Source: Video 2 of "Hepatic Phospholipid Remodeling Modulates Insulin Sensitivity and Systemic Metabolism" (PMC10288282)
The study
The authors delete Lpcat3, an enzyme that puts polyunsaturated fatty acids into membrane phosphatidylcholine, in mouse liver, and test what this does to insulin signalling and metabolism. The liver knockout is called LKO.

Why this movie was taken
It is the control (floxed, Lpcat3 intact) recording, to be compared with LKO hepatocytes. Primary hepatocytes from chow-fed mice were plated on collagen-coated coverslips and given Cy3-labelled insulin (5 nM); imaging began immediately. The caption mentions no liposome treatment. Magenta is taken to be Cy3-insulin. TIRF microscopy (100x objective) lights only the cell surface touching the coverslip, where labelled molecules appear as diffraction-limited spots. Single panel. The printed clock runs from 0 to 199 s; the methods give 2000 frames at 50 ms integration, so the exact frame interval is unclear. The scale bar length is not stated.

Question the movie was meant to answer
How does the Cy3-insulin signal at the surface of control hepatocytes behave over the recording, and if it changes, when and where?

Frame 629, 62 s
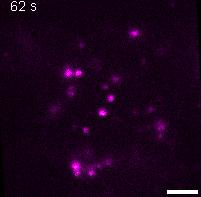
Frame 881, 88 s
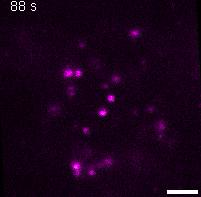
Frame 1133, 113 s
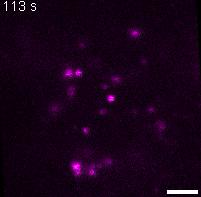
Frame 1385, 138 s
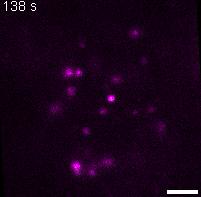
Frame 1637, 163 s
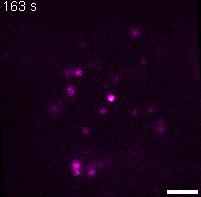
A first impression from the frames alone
Several separated sites partly recover in the same window, about 85 to 125 s. Seen: the chain-end spot is dim at about 85 to 91 s and clearly stronger by 108 to 125 s. The spot beside the double patch, nearly gone by 45 to 80 s, is visible again at 96 to 108 s. The far chain end and the outer end of the merged group also strengthen around 85 to 108 s. The lower central cluster collapses at 97 s within this window, and the double patch weakens. Inference: overlapping recoveries at distant sites suggest a shared cause, such as the basal membrane settling toward the glass or a slow focus change, rather than independent insulin recruitment. The losses then stand out as local events on top of that shared change. The notes treat most gains as local.

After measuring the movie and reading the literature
Insulin spots rebrighten locally, without one shared cause
In one recording of a mouse liver cell, four fluorescent insulin spots do brighten again partway through, but at differing times and while more of the other spots fade than brighten, so a single whole-surface shift toward the glass or focus change does not explain them; what does cause each rise is untested.

What could not be tested comes first: with a single evanescent channel and no focus record, the cause of any rise is open, and no second untreated control movie exists.

Insulin bound to hepatocytes gathers at discrete spots facing the glass. The first reader saw several distant spots recover at about 85 to 125 s and suspected settling membrane or drifting focus. The brightening is real: 4 of 4 named spots gain 25-49% above their troughs. The shared window is not: 1 of 4 starts near it. Three start at 60 s and one at 76 s, with peaks at 78, 92, 96 and 102 s. The chain-end spot has finished by 78 s and is 1% brighter at 105-110 s than at 85-90 s. Still frames had sampled a slow wobble.

Settling should lift most spots. Instead 4 of 21 rise and 6 of 21 fall over 75-95 s. The most that rise together is 6 of 21, with 5 falling, no more than shifted traces give (P 0.73). Average correlation is 0.012 (P 0.16), with no distance trend, although the same test detects an added common bump of 20% and marginally 10%. Background has no bump. Between 70-80 and 100-110 s, 6 spots narrow and 9 widen, unlike one focus shift. The three troughs at 60 s are no more coincident than onset density predicts (P 0.56).

Several results speak against complete independence. The first component exceeds chance with mixed signs (P 0.007), two named pairs correlate 0.42-0.47 at 60-140 s, and some group of four, not the named one, is correlated beyond chance. Overall sharpness rises slightly toward 80-90 s. Two of five other movies carry a small shared correlation, and S1 has 8 of 28 spots rising together at 42 s (P 0.043 uncorrected, 12 falling). A small regional effect therefore remains possible; my positive control did not test its detection.

The best account, for this movie only, is mainly local fluctuation of separate insulin-bearing spots. Bleaching was not separated from internalisation. None of five other movies has the same late group recovery.

The paper states only that most signal remains and shows this cell at 50 s steps. Fluctuating long-lived clathrin plaques and heterogeneous EGFR puncta are the nearest known cases. Interest is low: real local rises, unsupported common cause. A widefield or second-depth channel with logged focus would settle it.

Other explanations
1. Whole basal membrane settling: about 3%. Predicts same-sign gains; 6 of 21 fall while 4 rise, and a common 10-20% gain would have been detected.
2. Focus change as the shared cause: about 5%. For: the overall sharpness ratio rises from 0.346 (50-60 s) to 0.365 (80-90 s) and returns to about 0.351. Against: from 70-80 to 100-110 s, 6 of 21 spots narrow by over 0.1 px, 9 widen, 6 stay; of the named four, two widen while brightening or holding (chain end 2.44 to 2.65, far end 2.79 to 3.17) and two narrow slightly or little (2.40 to 2.31; 4.08 to 3.94). Some fits (merged or diffuse spots) are poor, one at the bound. No focus log, so a small contribution is not excluded.
3. Laser power or display rescaling: under 2%. No background bump; local rings change -1.8 to +0.5 counts while the named spots gain 13-20.
4. Regional membrane motion or drifting interference fringes, subset with mixed signs: about 12%. Fits the mixed-sign PC1 and the few correlated pairs. Flat local rings argue weakly against fringes because diffuse signal is small. My injected bump tested a shared change in all spots, not power for a small subset.
5. Cy3 blinking or photophysics: not excluded, about 3%; poor fit to rises lasting about 15-35 s in multi-molecule spots (inference).
6. Compression blocks: visible, unlikely to yield sustained 13-20 count disc changes (inference).

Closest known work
Nearest: PMC2731173 (Saffarian 2009; opened at passages). Same: long-lived endocytic spots (clathrin plaques) at the glass-facing surface often undergo prominent intensity fluctuations, and move inward only in their last 10-20 s. Differs: labelled coat proteins, other cell types, no insulin.
PMC4595625 (STAR, 2015; opened at passages). Same: EGFR puncta after ligand vary individually; some gain intensity without height change, some gain while approaching the glass. Differs: EGFR in COS-7, height measured by two wavelengths.
PMC8976038 and PMC2695004: seen only in search results, not opened. No search hit described recovery of Cy3-insulin spots in hepatocytes.
Left as new: only that such unsynchronised rises occur in 4 named Cy3-insulin spots of one control hepatocyte movie.

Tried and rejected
Global common mode (mean correlation, PC1, shifted-trace nulls, injected bumps of 5-35%); distance trend; co-rise counts in six movies; best-of-four selection: 0.42 vs null 95th 0.39, P 0.003, but the group is beside-double, far end, top spot and (61,95), and at 60-140 s it changes to four quite different spots. That the named-four correlation over the full movie reflects their common fall at 30-60 s is inference. Three onsets at 60 s looked like a shared event, together with abrupt loss at 60-62 s in spots at (152,87) and (166,76); the onset coincidence is not unusual (P 0.41-0.56), while the paired loss is one neighbourhood, not tested further. The onset uniformity test was inconclusive. Onset counts depend on the threshold. First all-movie correlations were not detrended; checks replace them.

